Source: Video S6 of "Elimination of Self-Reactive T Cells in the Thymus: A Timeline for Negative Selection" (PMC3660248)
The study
The authors add a peptide recognised by the F5 T cell receptor to living mouse thymic slices, so that F5 thymocytes receive a negative selecting signal together, and follow the cells by flow cytometry and two-photon time-lapse imaging.

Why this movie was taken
To relate the behaviour and fate of thymocytes to that of phagocytes. Purified CD4+CD8+ F5 thymocytes were laid on slices from LysM-GFP mice, treated with 1 nM specific peptide for 30 min, then incubated for various times before imaging, mostly in the medulla. Red: SNARF, thymocyte cytosol (lost when the membrane becomes permeable). Cyan: Hoechst, thymocyte nucleus (brighter when chromatin changes in apoptosis). Green: LysM-GFP phagocytes. A title card precedes more than one example, shown as 3D volumes; a white line is probably a cell track (not stated). Volumes were generally scanned every 30 s for 20-60 min; playback timing is not stated. Scale bars 10 µm.

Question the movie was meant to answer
How do thymocytes and phagocytes move and interact after peptide treatment, and does either cell's appearance change?

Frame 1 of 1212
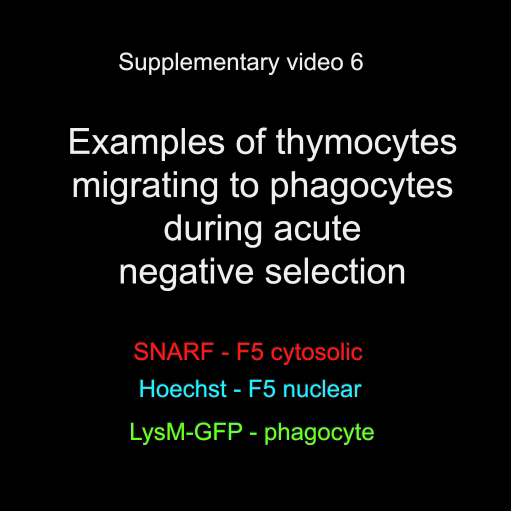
The system is the thymus purging its own repertoire. CD4+CD8+ thymocytes crawl among stromal and antigen-presenting cells, testing their T cell receptors against peptide–MHC. From other work, a strong signal raises calcium, slows or arrests the cell, and induces pro-apoptotic proteins such as Bim and Nur77, which lead to caspase activation and chromatin condensation. Macrophages and other phagocytes then recognise exposed phosphatidylserine and engulf the corpse so quickly that free dying cells are rarely found.

Here F5 thymocytes, which share one receptor, have met their peptide together in a living slice, so their deaths should be loosely synchronised. SNARF reports an intact thymocyte membrane, Hoechst the state of its chromatin, and LysM-GFP marks the host's phagocytes, probably mainly macrophages but possibly other myeloid cells too. Together they can order the events: does a thymocyte die first and wait to be cleared, or does it reach a phagocyte while still alive, and perhaps die in its grip? Phagocytes may also present peptide, so contact could deliver signal as well as clearance.

No cells are visible yet; this is the title card. Its wording, "thymocytes migrating to phagocytes", is the authors' claim that the thymocyte is the moving partner, which the coming frames must test.

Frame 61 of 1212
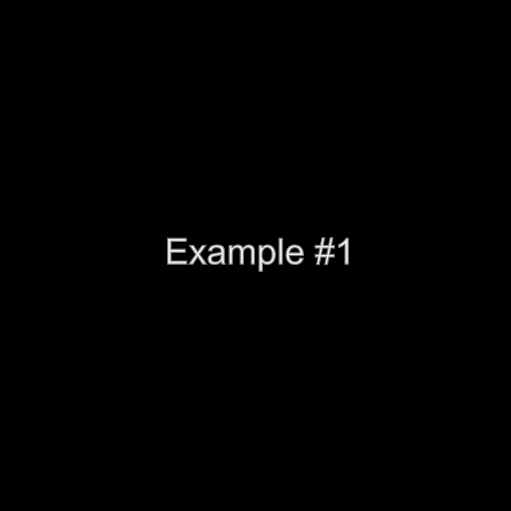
No thymocyte or phagocyte has appeared yet; this is a second card announcing the first example, so the interval says nothing about how either cell behaves. The card does imply that each example follows a chosen encounter, so the clips can show that a thymocyte is able to reach a phagocyte in a given state, but not how often selected cells do so.

When the cells appear, the starting state of the F5 thymocyte matters most. A cell that still holds SNARF, has a dim Hoechst-stained nucleus and changes position relative to its neighbours would be alive and motile before contact. A stationary cell with a bright, compact nucleus would already be dying, and the phagocyte would then be the likelier partner to close the gap, by moving or extending a process.

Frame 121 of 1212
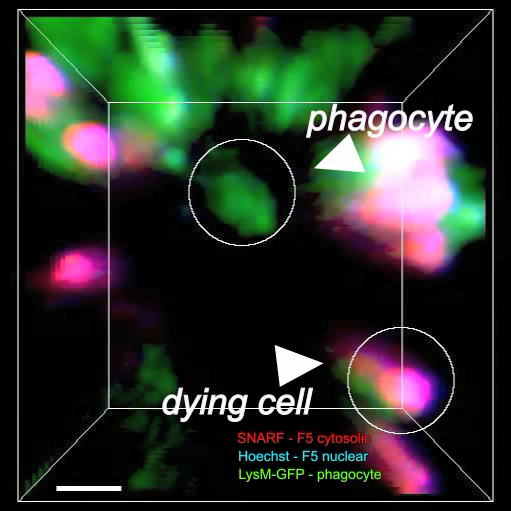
The F5 thymocyte marked as dying still holds SNARF around its Hoechst-stained nucleus, so its membrane is intact. "Dying" is the authors' label, perhaps given in hindsight; one time point cannot show whether its chromatin is changing. Its bright rounded body has a fainter extension pointing roughly toward the marked phagocyte. That elongated outline would suit a crawling cell, but motility is not yet shown, and some LysM-GFP beside it may belong to a different phagocyte already in contact or simply overlapping in depth.

The marked phagocyte is a compact oval without obvious thymocyte material, some 35–40 µm away in this projected view, several thymocyte diameters. One partner must therefore travel, or extend a long process, for them to meet. Nearby, intensely SNARF- and Hoechst-positive material is massed against LysM-GFP-positive cells, possibly clustered or engulfed thymocytes. Thus phagocytes in this neighbourhood may already be clearing others, though overlap alone cannot prove uptake.

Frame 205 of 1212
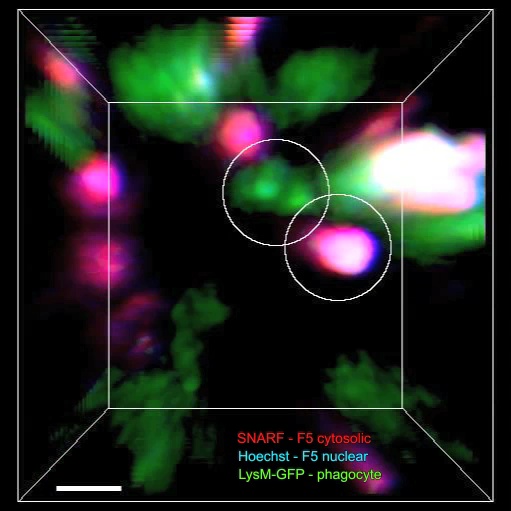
The F5 thymocyte is still alive enough to crawl, and it does most of the travelling toward the phagocyte. It moves a net 20–25 µm in this view, in uneven steps with one brief backtrack, then slows as it nears the marked phagocyte. Neighbouring cells do not share this shift, so tissue drift cannot explain it. The thymocyte leaves the LysM-GFP-positive cell beside its starting point, so that association was not a stable contact.

The phagocyte mostly stays in place, ruffling its outline, until late, when it lengthens and shifts about 5 µm toward the thymocyte. This could be probing or a response to a local cue; chance cannot be excluded. The two are now nearly touching in projection.

The thymocyte retains SNARF, and its Hoechst signal only fluctuates, without sustained brightening. "Dying" therefore probably describes its later fate. Its approach could be chemokine-guided or random crawling; one track cannot distinguish them.

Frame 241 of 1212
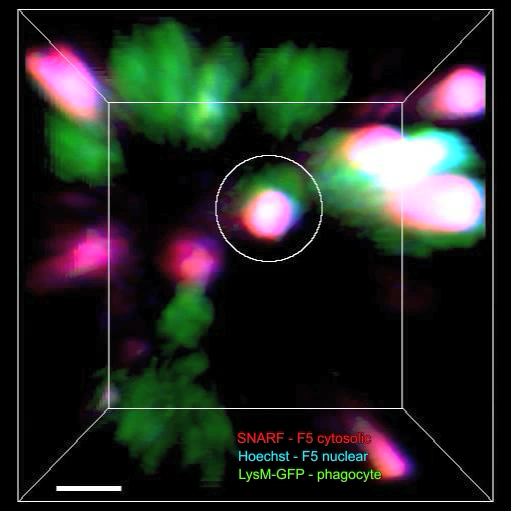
The living thymocyte completes its approach and docks on the phagocyte, before any clear sign of death. It advances about 12 µm, lengthening with its leading side toward the phagocyte, while the phagocyte shifts only about 3 µm. Once the two overlap, the thymocyte rounds up and stops ranging, as expected if adhesion or receptor signalling has arrested crawling. LysM-GFP briefly appears to ring it, then lies mostly to one side. The phagocyte may be cupping it, but overlap in depth could look the same, so engulfment is not established.

SNARF is retained, so the membrane is intact. Hoechst is bright after contact but no more than its earlier fluctuations, so chromatin condensation cannot yet be called.

The neighbouring crowded mass now resolves into several thymocytes around LysM-GFP-positive cells. One moves away, so not all were engulfed; another region is Hoechst-rich and relatively SNARF-poor, probably a dying or dead thymocyte.

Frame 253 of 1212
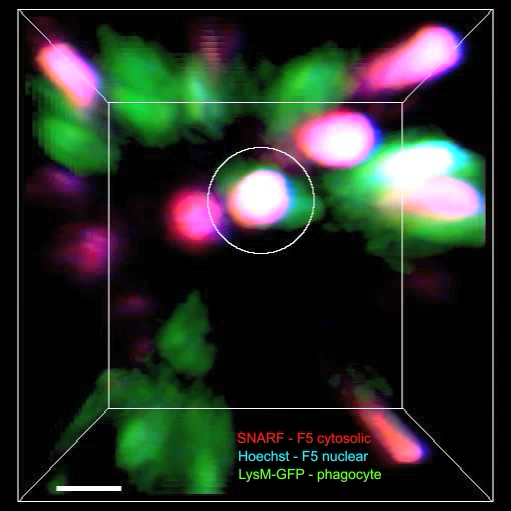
The F5 thymocyte is now held at the phagocyte rather than merely passing it. It stays rounded and shifts only about 3 µm, while LysM-GFP flanks it on opposite sides, as if the phagocyte were spreading around it. This strengthens the case for a cupped contact, although a cell lying above or below could look similar, so internalisation remains unproven.

Its nucleus looks brighter at the end, more so than in the nearby intact thymocytes, which might be the start of chromatin condensation. This rests on one time point and must persist to count. SNARF remains strong, so the membrane has not become permeable, and if death has begun, it is at an early stage.

Arrest is selective: a thymocyte beside the neighbouring phagocytes separates from them, elongating and then rounding, so contact does not always trap a cell. The Hoechst-rich, SNARF-poor material stays among those phagocytes, consistent with a retained dying cell or corpse.

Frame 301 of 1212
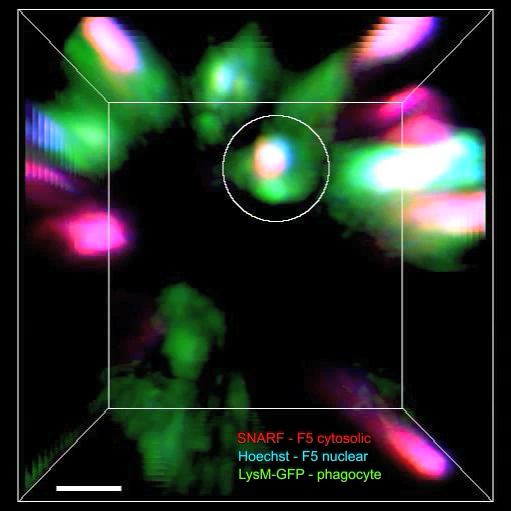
The phagocyte now appears to be engulfing the thymocyte, which is still SNARF-positive. LysM-GFP lies beside the cell at first, grows into a crescent hugging it, and finally surrounds much of it, brightest at one edge. The thymocyte deforms briefly into a teardrop but does not detach. Late on, the pair shifts together by roughly 7 µm, as expected if the thymocyte is being carried, though overlap in depth still leaves complete internalisation unproven.

The nuclear brightening I noted last time did not persist, so it was not condensation. By the end, the thymocyte's visible profile has shrunk from about 9 to 5–6 µm and looks bright and compact. This could be apoptotic shrinkage with chromatin condensing, or partial covering by the phagocyte. SNARF persists, so the membrane has not clearly failed.

Other thymocytes pass nearby and leave, so retention remains selective. The Hoechst-rich, SNARF-poor material stays among the neighbouring phagocytes, consistent with a corpse held there.

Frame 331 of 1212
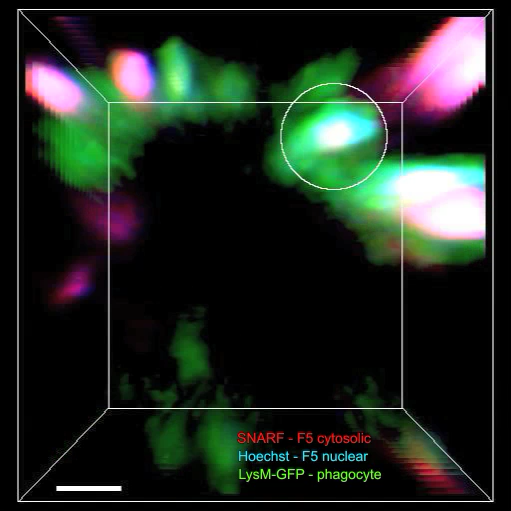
The thymocyte now appears to die in the phagocyte's grip. Its mixed SNARF–Hoechst signal becomes Hoechst-dominated early in the interval, and it stays that way even through a brief dimming. This fits chromatin condensing as the membrane becomes permeable and cytosol leaks out. Some SNARF may remain in the saturated core, and acidification in a phagosome could also alter this pH-sensitive dye.

The order matters: the cell was SNARF-positive when it arrived and was cupped, so the phagocyte did not simply collect an already permeable corpse. Whether it delivered the death signal or captured a cell already committed by peptide cannot be told from this movie.

The phagocyte carries its cargo about 10 µm to the edge of the neighbouring phagocytes, and this joint movement with LysM-GFP around the nucleus strengthens the case for engulfment. The Hoechst signal no longer looks consistently small, so last interval's shrinkage was probably partial covering or shape change. The neighbouring Hoechst-rich material looks similar, supporting its reading as an earlier corpse.

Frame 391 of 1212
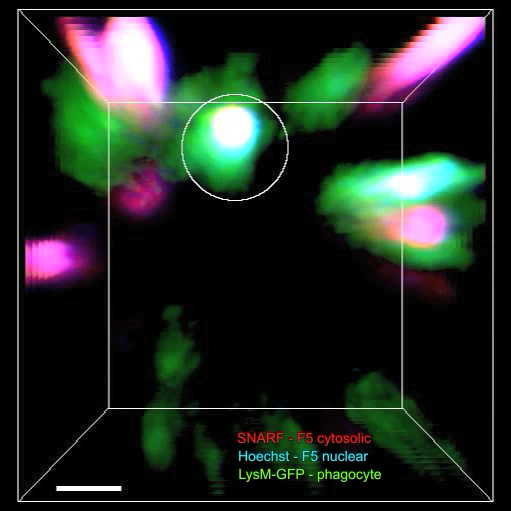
The phagocyte carries the dying thymocyte away from the neighbouring phagocytes, covering about 15 µm in this view, most of it in one rapid stretch before it slows. Cargo and LysM-GFP travel together while surrounding cells do not make the same move, so this is active phagocyte crawling and the strongest evidence yet for engulfment. The phagocyte also rounds up around its load, so holding a corpse does not keep it from moving.

The thymocyte's nucleus remains Hoechst-dominated and, after a brief dimming, ends as a bright, compact ball. The SNARF-rich rim of an intact cell does not return, which supports condensed chromatin and loss of most of the cytosolic dye. Some SNARF-channel signal persists in the centre, though, and strengthens as Hoechst does. It could be spill-over from the saturated nucleus or dye still trapped inside, so complete membrane failure is probable rather than shown. No breakdown is visible yet.

Among the neighbouring phagocytes, the Hoechst-rich body now separates clearly from a rounded, SNARF-positive thymocyte alongside it. An intact cell and a probable corpse thus lie against the same phagocyte or adjoining ones; whether that intact cell is held or next to die is still open.

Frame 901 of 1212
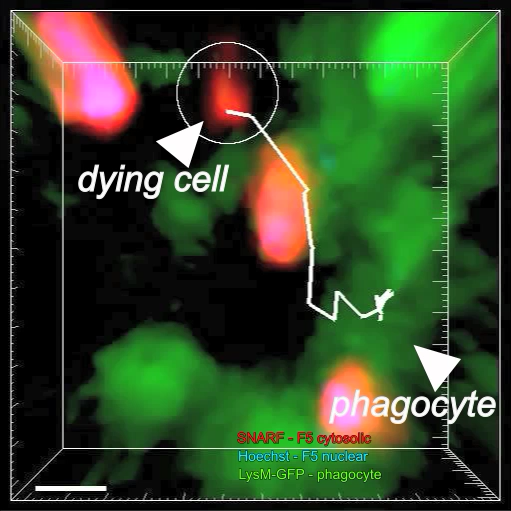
A second thymocyte has now lived and died between examples, and it repeats the first one's order: alive on arrival, dead afterwards. The first phagocyte had meanwhile kept its Hoechst-dominated cargo, unbroken, to the end of its clip, while the intact thymocyte beside the neighbouring corpse was cut off at the edge of the volume, so it probably crawled out.

In the second example, a SNARF-positive thymocyte leaves one LysM-GFP-positive cell and reaches the rim of a large phagocyte that already holds Hoechst-rich, SNARF-poor material. It ranges past, returns, lingers at the rim pressed against other thymocytes, then moves in among the corpses. It is SNARF-positive there in one volume and Hoechst-dominated in the next. Video S5 shows this encounter with a clock, placing the loss within 2 min, after some 18 min or more around the rim. LysM-GFP surrounds the nucleus, so death inside the phagocyte is likely, although overlap in depth remains possible. Its net travel was about 30 µm, whereas the phagocyte largely stayed put. Thymocytes at the rim keep SNARF to the end, so this phagocyte does not kill all it touches.

A third encounter now begins in a denser LysM-GFP network. Its "dying" thymocyte is SNARF-positive, without a condensed nucleus, and starts away from the marked phagocyte; the drawn track predicts about 35 µm of travel, then confinement.

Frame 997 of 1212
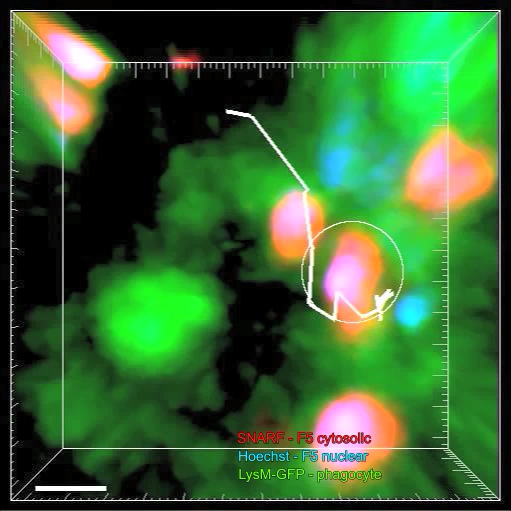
The third F5 thymocyte repeats the approach seen in the first two: it is alive, motile and membrane-intact, and it travels about 31 µm net toward the marked phagocyte's neighbourhood. It moves in bursts, with one long run of about 17 µm between successive volumes, a pause while pressed against another SNARF-positive thymocyte, then renewed crawling that leaves a neighbour behind. The two overlap during the pause, so which of them moves on rests on the authors' track. Either way the contact was transient, and the marked phagocyte has shown no comparable move to close the gap.

The thymocyte now lies among LysM-GFP-positive processes, but it is not clearly cupped. SNARF persists around the nucleus without sustained Hoechst brightening; its enlarged outline probably includes a second thymocyte, since another SNARF-positive cell had just been beside this site.

A compact Hoechst-rich, SNARF-poor body sits within LysM-GFP close by, near where the track becomes confined, so this phagocyte or an adjoining one has probably already taken up a corpse. Phagocytes here may attract or retain selected thymocytes, or this may simply be a frequented niche; one directed-looking path cannot separate guidance from chance.

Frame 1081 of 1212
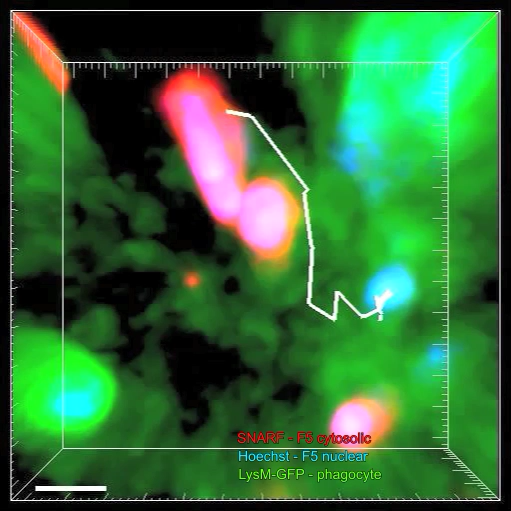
The third F5 thymocyte dies where it stopped. It first advances about 5 µm and rounds up, still SNARF-positive, against the earlier corpse among LysM-GFP processes. Between two successive volumes it then loses nearly all its SNARF, leaving a small, dim nucleus that brightens and stays Hoechst-dominated while shifting about 6 µm. Membrane failure with condensed chromatin is the likely cause. Intact thymocytes nearby keep their SNARF, so bleaching cannot explain the loss. A second SNARF-positive cell that had overlapped it is seen separately just before the loss, and both Hoechst bodies are visible side by side, so neither a departing neighbour nor the older corpse was mistaken for this cell.

This again places arrival and arrest at a phagocyte before visible death. The surrounding LysM-GFP is too diffuse to show when, or whether, the cell was engulfed.

The older corpse later shrinks and dims, through digestion or a move in depth. A large Hoechst-rich area flares up beside a bright phagocyte deeper in the network and then fades, too briefly to be a new death. Elsewhere, a bright phagocyte appears with Hoechst-rich material apparently inside it, probably another cleared thymocyte, while neighbouring thymocytes remain intact, so death is selective or staggered.

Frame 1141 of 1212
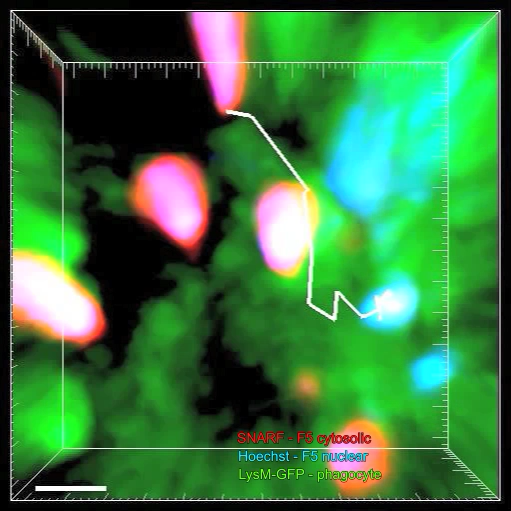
The third thymocyte remains dead where it stopped, and the phagocyte region retains it rather than letting it drift away. Its compact nucleus stays Hoechst-dominated, with no return of SNARF, and moves only 2–3 µm; the neighbouring corpse shifts similarly, so this may be shared movement of the surrounding phagocyte or tissue. The persistence supports irreversible membrane failure, but LysM-GFP is still too diffuse to prove engulfment.

The older corpse looks larger and brighter again, so its earlier shrinkage was probably a change in depth or orientation, not digestion. The large Hoechst-rich area beside the bright phagocyte likewise returns after fading, rising and falling from volume to volume. It is probably corpse material moving in depth, since no intact thymocyte was seen dying there.

Live F5 thymocytes are still crawling. Those pressed together separate: one withdraws toward the edge of the volume, while another shortens into a teardrop. A further cell elongates along a phagocyte at the edge as it enters, so the dead cell's arrest does not reflect a general loss of motility in the slice.

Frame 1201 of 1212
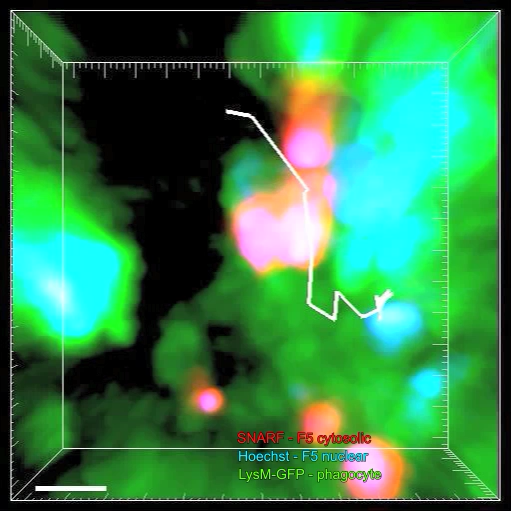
Phagocytes in this field hold far more thymocyte debris than the tracked death alone could supply. One at the edge advances roughly 7 µm, then slows, as a large Hoechst-rich, SNARF-poor mass rimmed by LysM-GFP comes into view and stays. At 10–15 µm across, the mass is too big for one condensed nucleus, so it probably represents several engulfed corpses. It appears while the thymocyte alongside is still SNARF-positive, so it did not come from that cell. That neighbour then disappears; it may have left the volume, been covered or died. The Hoechst-rich area in the opposite phagocyte region dips and returns to its largest, but it has fluctuated throughout, so this need not mean new corpses.

The third tracked thymocyte stays Hoechst-dominated, shifting only about 3 µm and dimming at the end, without clear break-up. Intact thymocytes still arrive and gather beside phagocytes, so contact alone does not kill at once.

In all three chosen examples, a live thymocyte travelled to a phagocyte region, lingered, then showed signs of death. Engulfment was best supported in the first and likely in the second, and none reveals whether the phagocyte triggered death.

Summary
During negative selection, peptide-stimulated thymocytes die and phagocytes clear them. In all three chosen examples, a living F5 thymocyte reached a phagocyte region before visible death. Times are frame numbers; only the second example can be timed, because Video S5 shows it with a clock (12 frames are 2 min).

In the first, a SNARF-positive thymocyte crawled about 23 µm by frame 205, docked by 241 and was progressively surrounded by LysM-GFP through 301. From 307 its signal was Hoechst-dominated, suggesting condensed chromatin and probable membrane failure, although SNARF-channel signal persisted in the saturated core. The phagocyte then carried it about 15 µm by 391, the best evidence for engulfment.

In the second (541–840), a thymocyte reached the rim of a phagocyte already holding Hoechst-rich material, lingered there for some 18 min or more, moved in among it still SNARF-positive at 745, and had lost SNARF by 757, within 2 min. Death inside the phagocyte is likely.

In the third (from 901), a thymocyte travelled about 31 µm by 997, arrested beside an earlier corpse, then abruptly lost SNARF between 1009 and 1021. Diffuse LysM-GFP left its engulfment unproven. Other thymocytes remained intact and motile. By 1201, a large Hoechst-rich mass in an edge phagocyte suggested several accumulated corpses.

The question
The movie answers partly. Thymocytes do most of the travelling, then slow or arrest at phagocytes (frames 121–253, 541–745 and 901–1009), while the phagocytes stay nearly in place; the first shifts only a few µm before contact. Thymocyte appearance clearly changes: SNARF falls and Hoechst comes to dominate after arrival (301–307, 745–757 and 1009–1021). The first phagocyte extends around its target, then rounds and crawls with it (241–391); no consistent change in LysM-GFP brightness was established.

Arrival before visible death is therefore seen in three examples, although tracked cells overlap neighbours in the second and third, where identity rests on the authors' tracks. The movie does not show whether the approach is guided, whether the phagocyte triggers death, or how common the sequence is, because the encounters were selected and there is no no-peptide control.

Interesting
1. The first thymocyte was cupped while still SNARF-positive (253–301), and the second was SNARF-positive among a phagocyte's corpses just before it died (745). Phagocytes may help to kill, or may recognise early apoptosis before the membrane fails. I am fairly sure of the order, unsure of the cause from this movie alone. Later work in slices with a different T cell receptor favours help: depleting phagocytes or removing the phosphatidylserine receptor Tim-4 spared thymocytes (PMC6957271). Adding a caspase or phosphatidylserine reporter to imaging like this would show whether commitment precedes cupping.

2. The second and third thymocytes died beside earlier corpses (745–757 and 1009–1021), and large Hoechst-rich masses lay in phagocyte regions. Some phagocytes may be repeated disposal sites, perhaps attracting or presenting peptide to thymocytes; deletion is more efficient when the phagocyte also presents the peptide (PMC6957271). Confidence is low to moderate, because crowding and selection of examples could explain it. Compare death positions with randomised positions, and block candidate chemokine receptors.

3. A loaded phagocyte crawled about 15 µm (331–391), so uptake did not immobilise it. Crawling might take corpses to digestion sites or be ordinary patrolling. I am moderately sure of the movement, not its purpose. Track loaded and empty phagocytes with a phagosomal acidification sensor.

